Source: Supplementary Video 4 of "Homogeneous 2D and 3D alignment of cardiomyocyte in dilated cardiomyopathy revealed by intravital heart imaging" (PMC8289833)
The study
The authors image how heart muscle cells are arranged in living control mice and in a mouse model of dilated cardiomyopathy. Separately, they culture heart muscle cells on substrates that set cell alignment and measure their motion.

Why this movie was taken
It belongs to the culture experiment and is the linear-alignment condition; a companion movie shows cells on randomly oriented fibres. Cardiomyocytes from newborn (day 0) Wistar rats were seeded on a gelatine-coated, linearly aligned nanofibre substrate and cultured for 7 days. Spontaneously beating cells were filmed at 37 °C and 5% CO2. Single panel, label-free bright field in greyscale, no fluorescent marker; 10× objective, 256 × 256-pixel region of interest. Recording was at 150 frames/s for 10 s with a cell motion imaging system. No clock or scale bar is visible in the first and last frames, and the playback speed of this file is not stated.

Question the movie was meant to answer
How do cardiomyocytes cultured on linearly aligned fibres move as they beat, in direction, speed and extent, and how does this compare with cells on randomly oriented fibres?

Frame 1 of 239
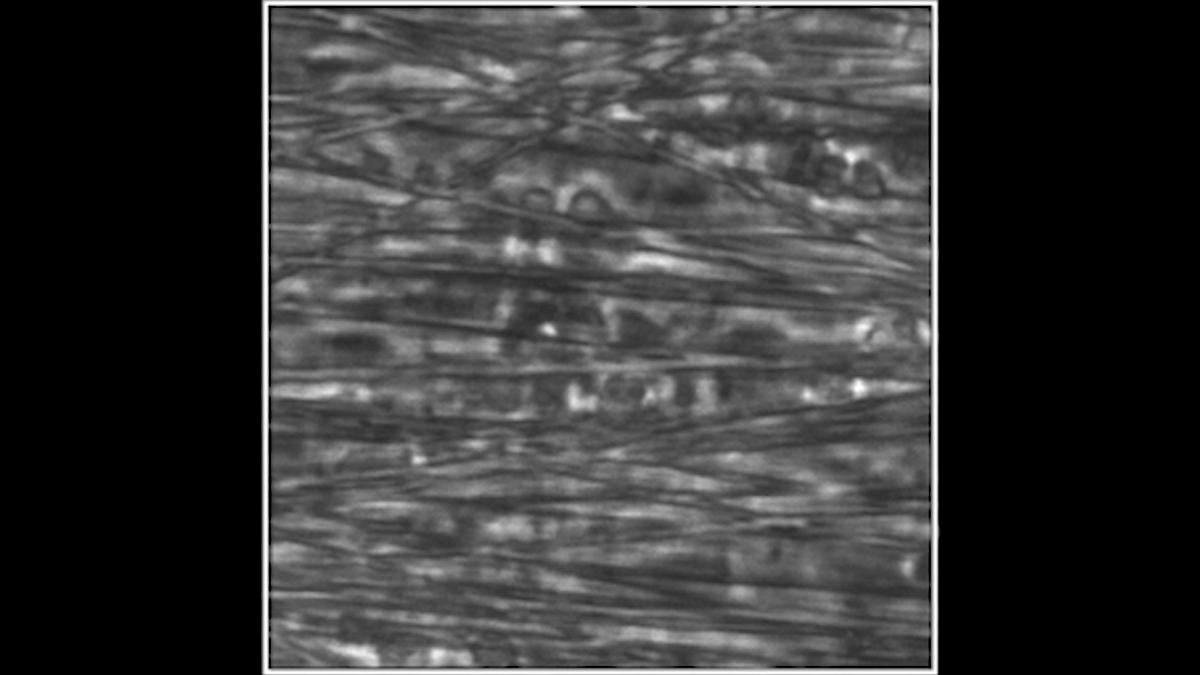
Neonatal rat cardiomyocytes have spent a week on a sheet of gelatine-coated nanofibres, and the culture has taken on the grain of that sheet. Most fibres run nearly parallel, with a few crossing obliquely in one region, and the material between them is drawn out along the same axis. Rounded bodies among the fibres are probably nuclei, thicker cell bodies or loosely attached cells; without a label, refraction alone cannot separate myocytes from fibroblasts or mark cell borders.

In cultured cardiomyocytes generally, spontaneous depolarisation spreads through gap junctions, calcium enters and triggers further release from the sarcoplasmic reticulum, and myosin pulls on actin until calcium is pumped away and the cell relengthens. Adhesions to a grooved or fibrous surface tend to orient myofibrils along it, so sarcomere shortening should add up along one axis. The experiment tests whether beating motion actually follows that axis, and how fast and far it goes, compared with cells on random fibres.

This frame establishes alignment of the substrate and, largely, of the cells, but sarcomeres are not resolved, and one still image cannot say whether the cells are at rest or mid-beat. It serves as the reference position for the motion that follows.

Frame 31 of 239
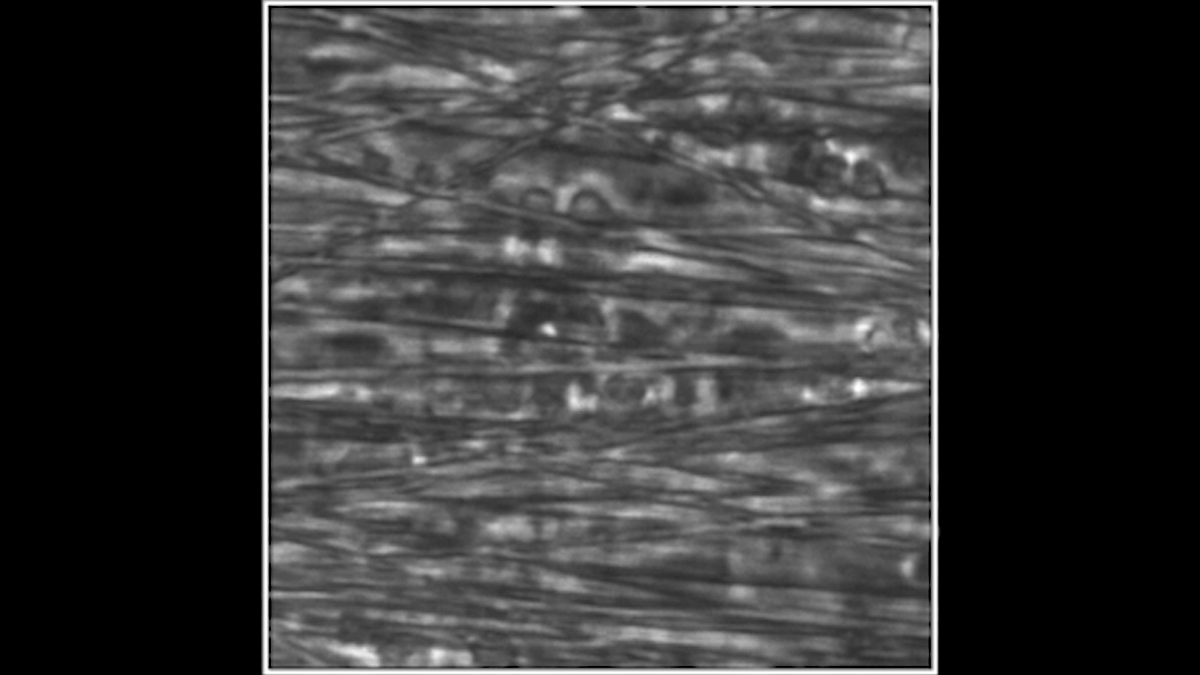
The cardiomyocytes show no visible contraction over this interval. Cell bodies and the refractile spots between fibres hold their positions along and across the fibre axis in every image, with nothing beyond flicker. The likeliest reading is that the sheet is in diastole between spontaneous beats, with cytosolic calcium low and few cross-bridges pulling, which would make the first frame a resting reference.

The length of this pause is uncertain because the playback speed is unknown and each recorded image appears twice in the file, so thirty frames hold only fifteen moments. If those are consecutive recordings at 150 per second, they cover about 0.1 s, easily a normal gap between beats. If the file condenses the full ten seconds, they cover about 1.3 s, and only a twitch shorter than the spacing of the images, under 0.1 s, could have been missed. Beats too small to resolve also remain possible. The stillness therefore says nothing yet about whether the cells shorten along the fibres.

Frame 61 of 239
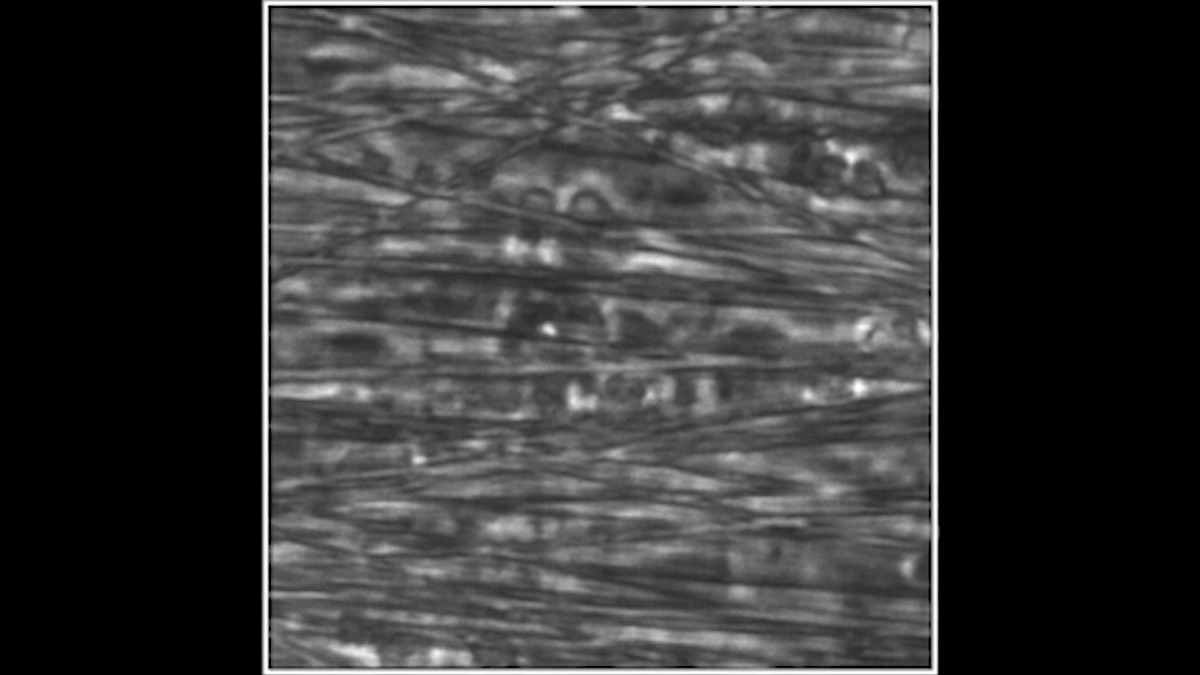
The cardiomyocytes again show no resolvable beat. Refractile spots, dark cell bodies and the fibres beside them keep the same positions along and across the fibre axis, so no shortening, or recoil from an earlier shortening, is visible. The sheet is still best read as being in diastole, with calcium held low by the sarcoplasmic reticulum pump and sodium-calcium exchange while pacemaking cells drift toward threshold.

The longer pause does not choose between playback rates. If the images are consecutive recordings, the quiet now spans about 0.2 s; if ten seconds are condensed, about 2.5 s. Reported spontaneous rates for neonatal rat myocytes run from about one beat every three seconds (PMC5335656) through roughly 40 per minute (PMC5017731) to about 130 per minute (PMC3440323), so either pause would be ordinary. Direction, speed and extent of motion remain untested.

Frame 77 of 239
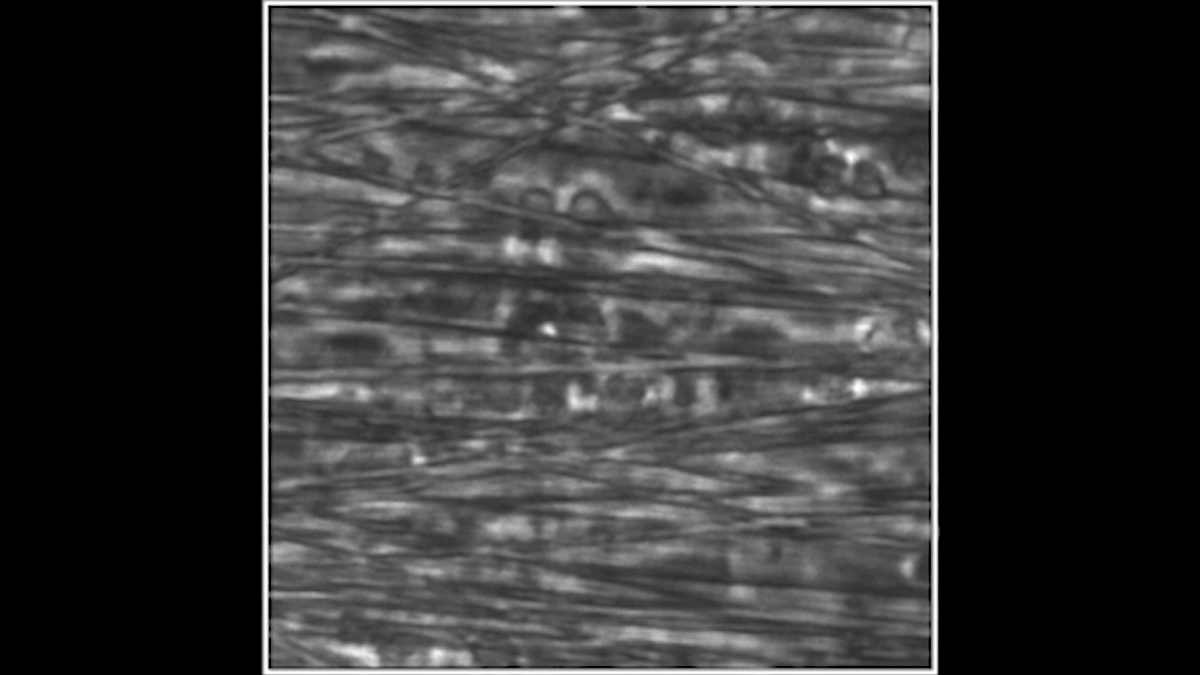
The cardiomyocytes still make no beat that can be resolved. Through this interval the paired rounded bodies beside the oblique fibres, the elongated cell bodies and the refractile spots keep their spacing along and across the fibre axis. Their slight changes are no larger than flicker, with no sequence of shortening and relengthening.

Prolonged diastole remains the simplest reading, and every image since the start has been equally still. Very small contractions are possible, perhaps because stiff fibres resist myosin's pull, but they would have to move the cells by less than a few hundredths of one percent of the field width. Quiet myocytes and non-contractile fibroblasts look the same at this point, so the fraction of cells able to beat is unknown.

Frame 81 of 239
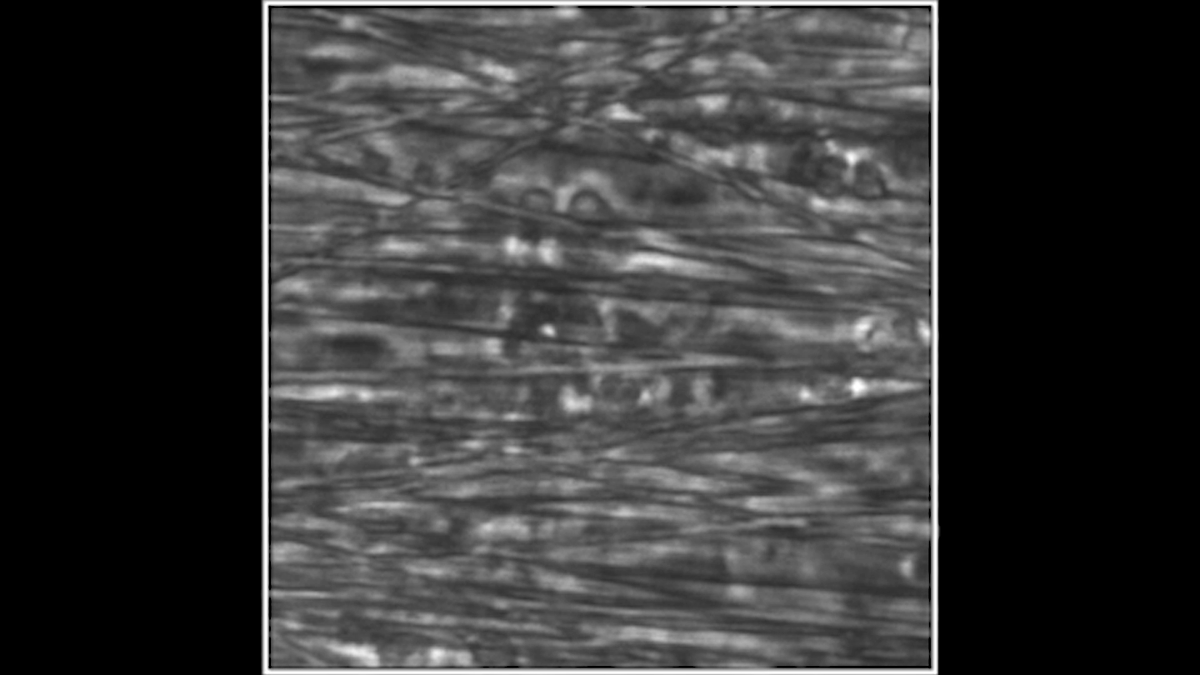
Many of the cardiomyocytes now begin to contract together. The first displacement shows at frame 79, about a sixth of what is to come within two more frames of a fast stroke. In the mid-field strip the bright refractile edge and its rounded body slide along the fibre axis, with a sideways component about a quarter as large, and cell bodies and spots in neighbouring strips on one side shift the same way. The strip's far end beyond the compressed region moves in the opposite direction, toward them, so material there is closing in by about 3%, while the rounded body's side is stretched.

Across the fibre on the other side, cells alongside the compressed region also move inward, and a dark body between two refractile edges draws both ends together by about 4%. That is what an actively shortening cell does; calcium has probably risen and myosin is pulling, though calcium is not shown. Smaller patches beyond the nearly still paired bodies start in the same image. Opposed motion across a still band rules out stage drift and fits electrical spread better than one cell dragging the rest, without proving it.

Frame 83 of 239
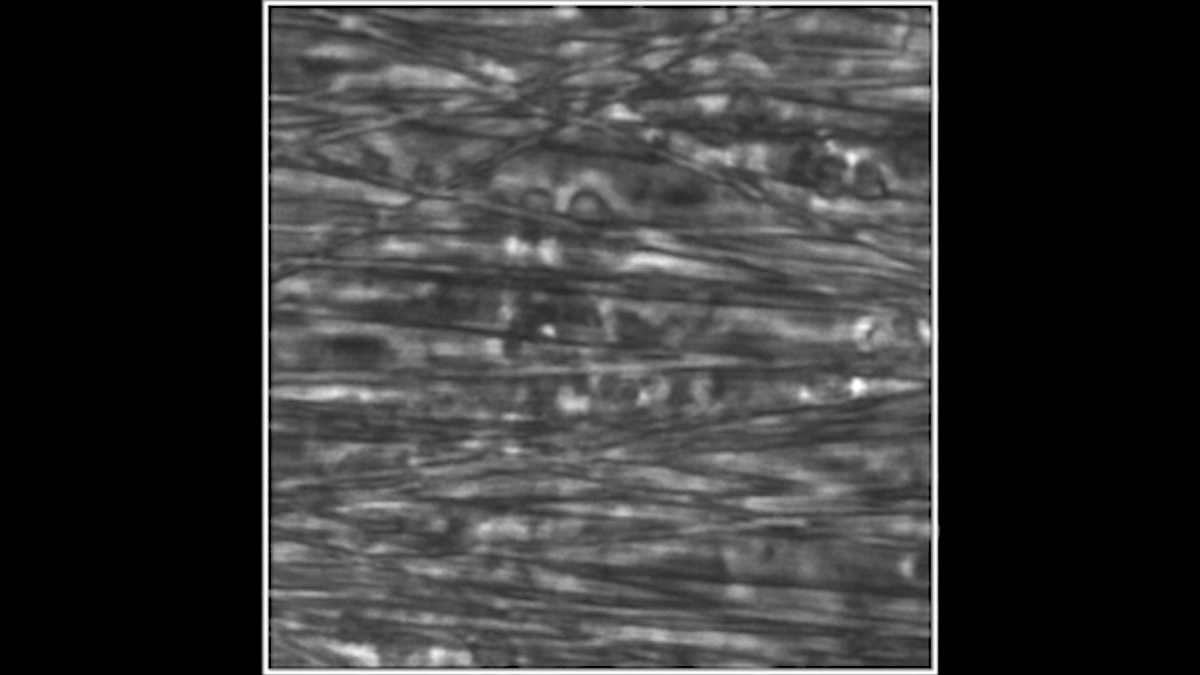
The myocytes are still in their shortening stroke, now at about nine-tenths of its final extent and slowing. The bright refractile edge, the rounded body and the small bright spot at that body's far end shift together along the fibre axis with little change in spacing, so this group is carried by tension rather than shortening itself. The strip's opposite end comes toward it, shortening the stretch between them by about 4%, while the end beyond the rounded body follows only about a third as far and the material there is stretched.

Across the fibre on the other side, the cells beside the compressed region keep moving inward against the edge's direction, and the dark body between two refractile edges has shortened by about 5%. Cells in the next strip on the near side move as far as the edge. Several groups are therefore shortening toward their own still points, with calcium probably high and myosin cycling, rather than all being dragged one way. Separate patches moving in step suggest shared electrical activation; drag through fibres and adhesions could add to it.

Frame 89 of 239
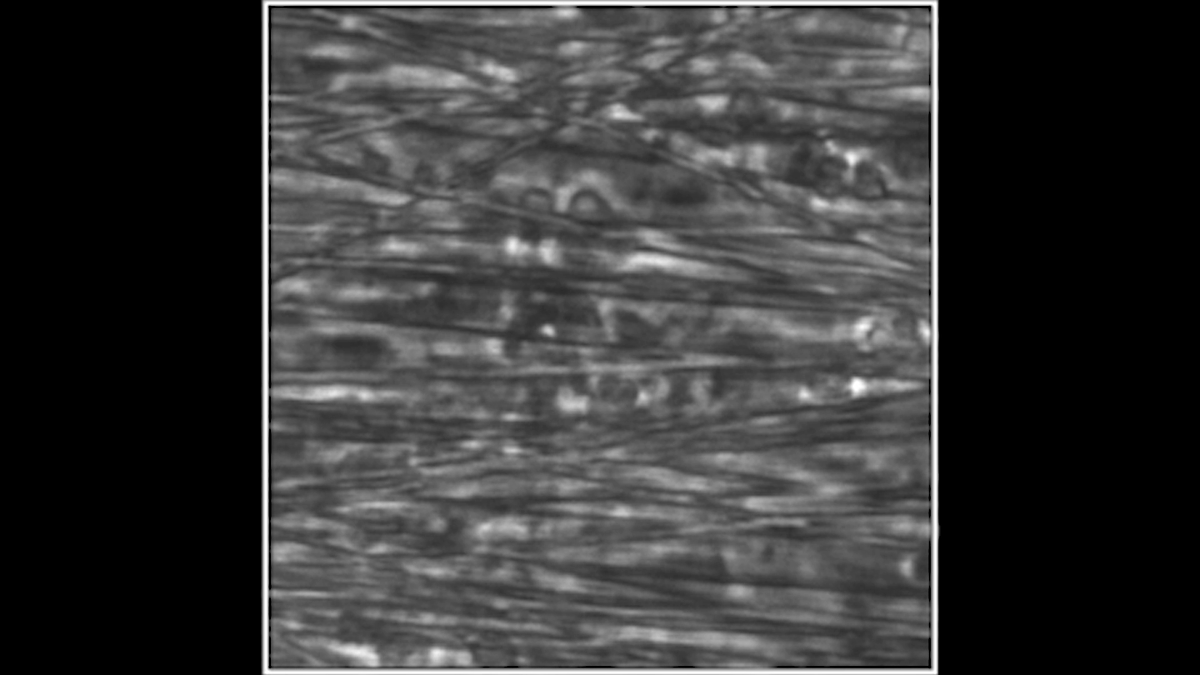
The contracting myocytes complete their stroke, reach peak shortening near frame 87, and by the end of the interval have just begun to relengthen. The bright refractile edge, its rounded body and the small bright spot finish a shift of about 1.3% of the field width; at peak, the compressed part of the strip is about 5% shorter and the dark body across the fibre nearly 6%. In other work, spontaneously beating neonatal rat myocytes on coverslips shortened by about 7% (PMC5017731).

The summit is rounded rather than held: motion stays within a tenth of its maximum for only about four distinct images, and the last of these already shows a slight return. Force from cycling myosin is probably balanced only briefly by stretched neighbours, adhesions and fibres before calcium removal tips the balance, though neither is measured. The paired bodies near the oblique fibres barely move, but smaller patches beyond them have peaked at the same time.

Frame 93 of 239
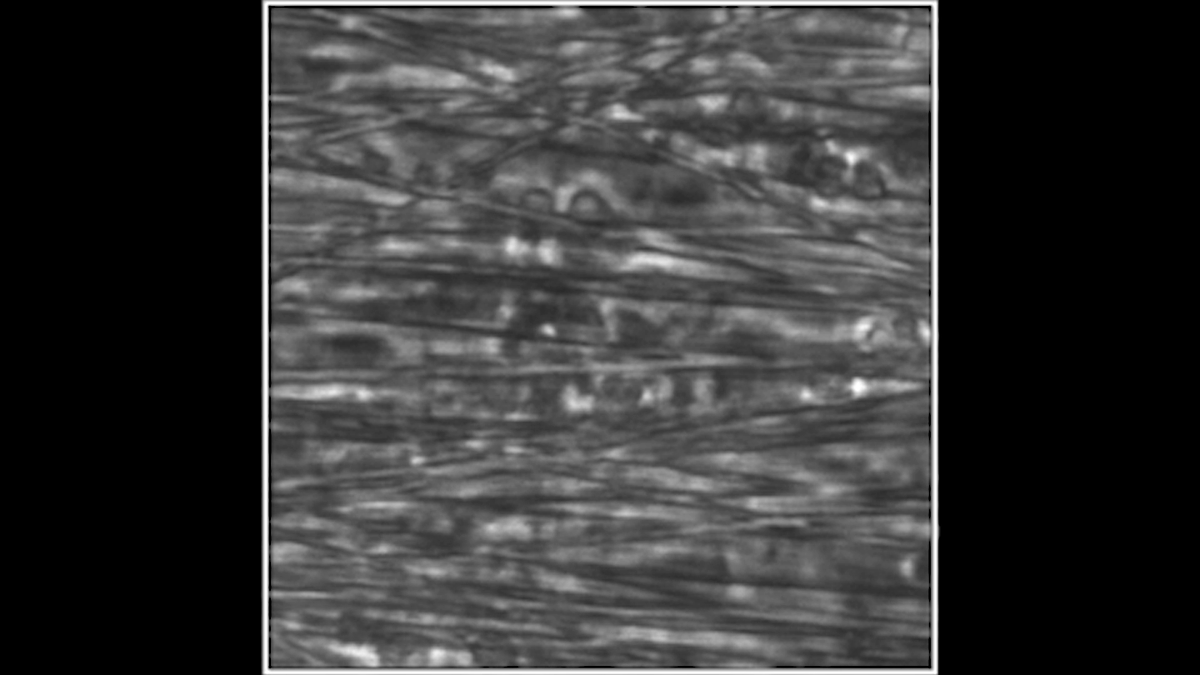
The contracting myocytes are relengthening. By frame 93 a little over half of the shortening at peak has been given back, slowly at first and then faster. In the mid-field strip the refractile edge, its rounded body and the small spot slide back along the fibre axis, and the cell body in a strip on the same side returns about as far. Cells across the fibre on the other side and the strip's opposite end move back too, outward from the compressed region, so the ends of the shortened cells separate again.

Underneath, calcium is probably being pumped back into the sarcoplasmic reticulum and exported, so cross-bridges let go and stretched neighbours, titin and adhesions pull the cells out. Because both sides retreat along the paths they came in by, relaxation explains this better than a new pull from the stretched side. The shared timing across separated patches fits coupled activation, although mechanical linkage cannot be excluded.

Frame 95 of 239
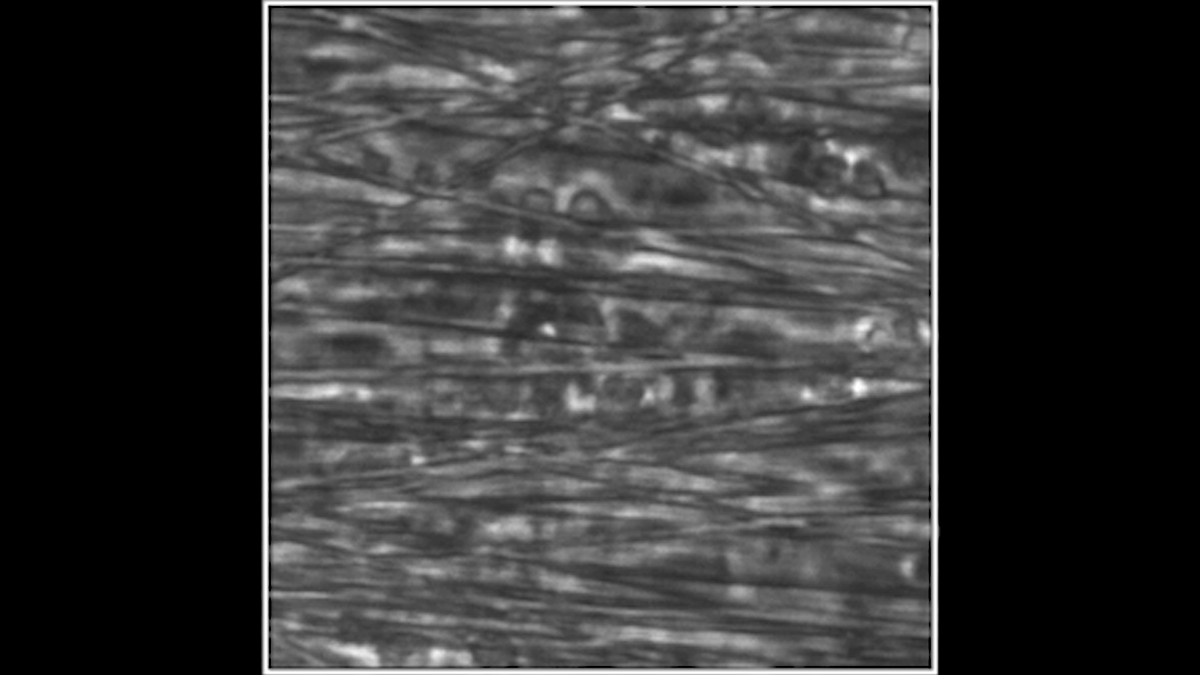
The myocytes are still relengthening, in every region that contracted, and the recoil is now slowing. Displacement halves again, to about a fifth of its peak. The bright refractile edge, the rounded body's far spot and the next patch along the strip all move back along the fibre axis, and the cell body on the same side is almost home, slightly ahead of the edge. Across the fibre, the cells that had moved inward keep retreating outward.

Probably most cross-bridges have detached as calcium is cleared, leaving elastic recoil from titin, adhesions and stretched neighbours, slowed by viscous drag. Neighbours that finish sooner could have cleared calcium earlier or could be under less load; the movement alone does not say which. Peak to this point has taken about four distinct images, much as the stroke did, but the fastest recoil step was only about two-thirds of the fastest stroke step, so relaxation was the slower movement.

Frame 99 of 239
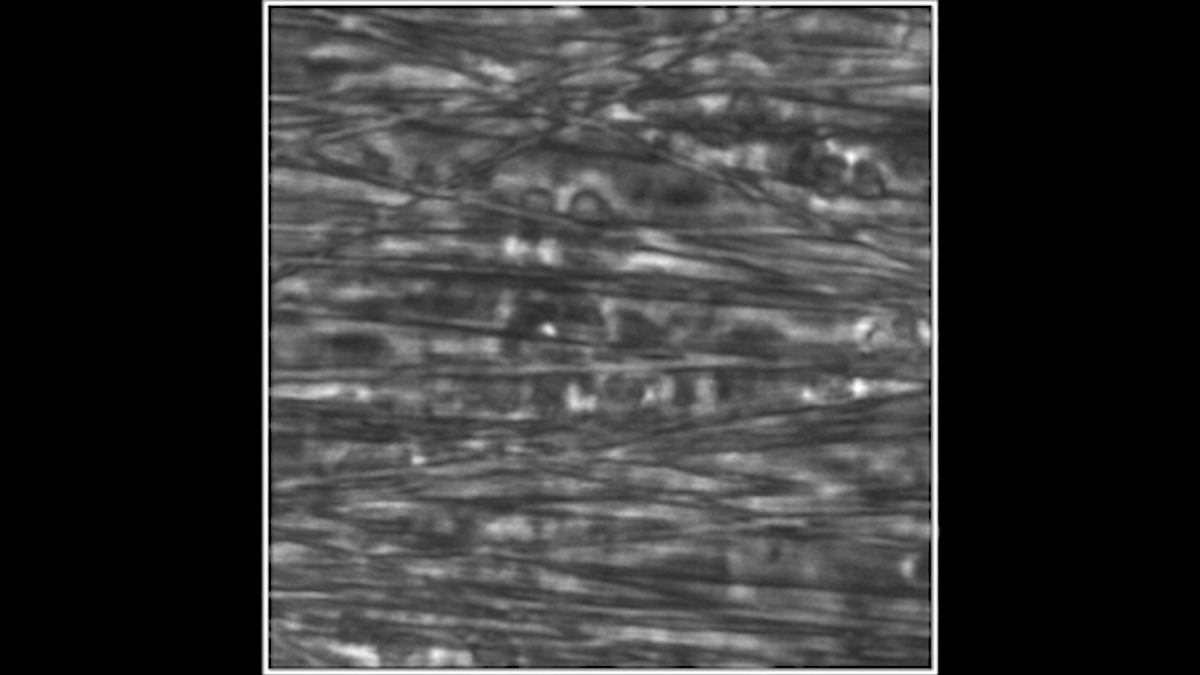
The myocytes have almost finished relaxing. The fast recoil is over, and what remains is a slow tail: displacement falls from about a fifth to less than a tenth of its peak, back toward the starting positions, in strips on both sides as well as in the mid-field strip.

This fits the end of relaxation, with calcium probably near diastolic levels and few cross-bridges attached. The tail could be viscous creep of cells and fibres or the last calcium leaving the cytosol. In human stem-cell cardiomyocyte sheets, fast and slow relaxation phases were seen, and the slow one was tentatively linked to sodium-calcium exchange (PMC7511828); whether that applies here is a guess.

The time from about a fifth of peak to peak, and from peak back to a fifth, was about four images each. In spontaneously beating neonatal rat engineered heart tissue at 37 °C those phases took about 67 and 92 ms (PMC4160570). Consecutive recording at 150 per second would give under 30 ms each, implausibly fast, while condensing ten seconds would give about a third of a second. The file has therefore probably skipped recorded images.

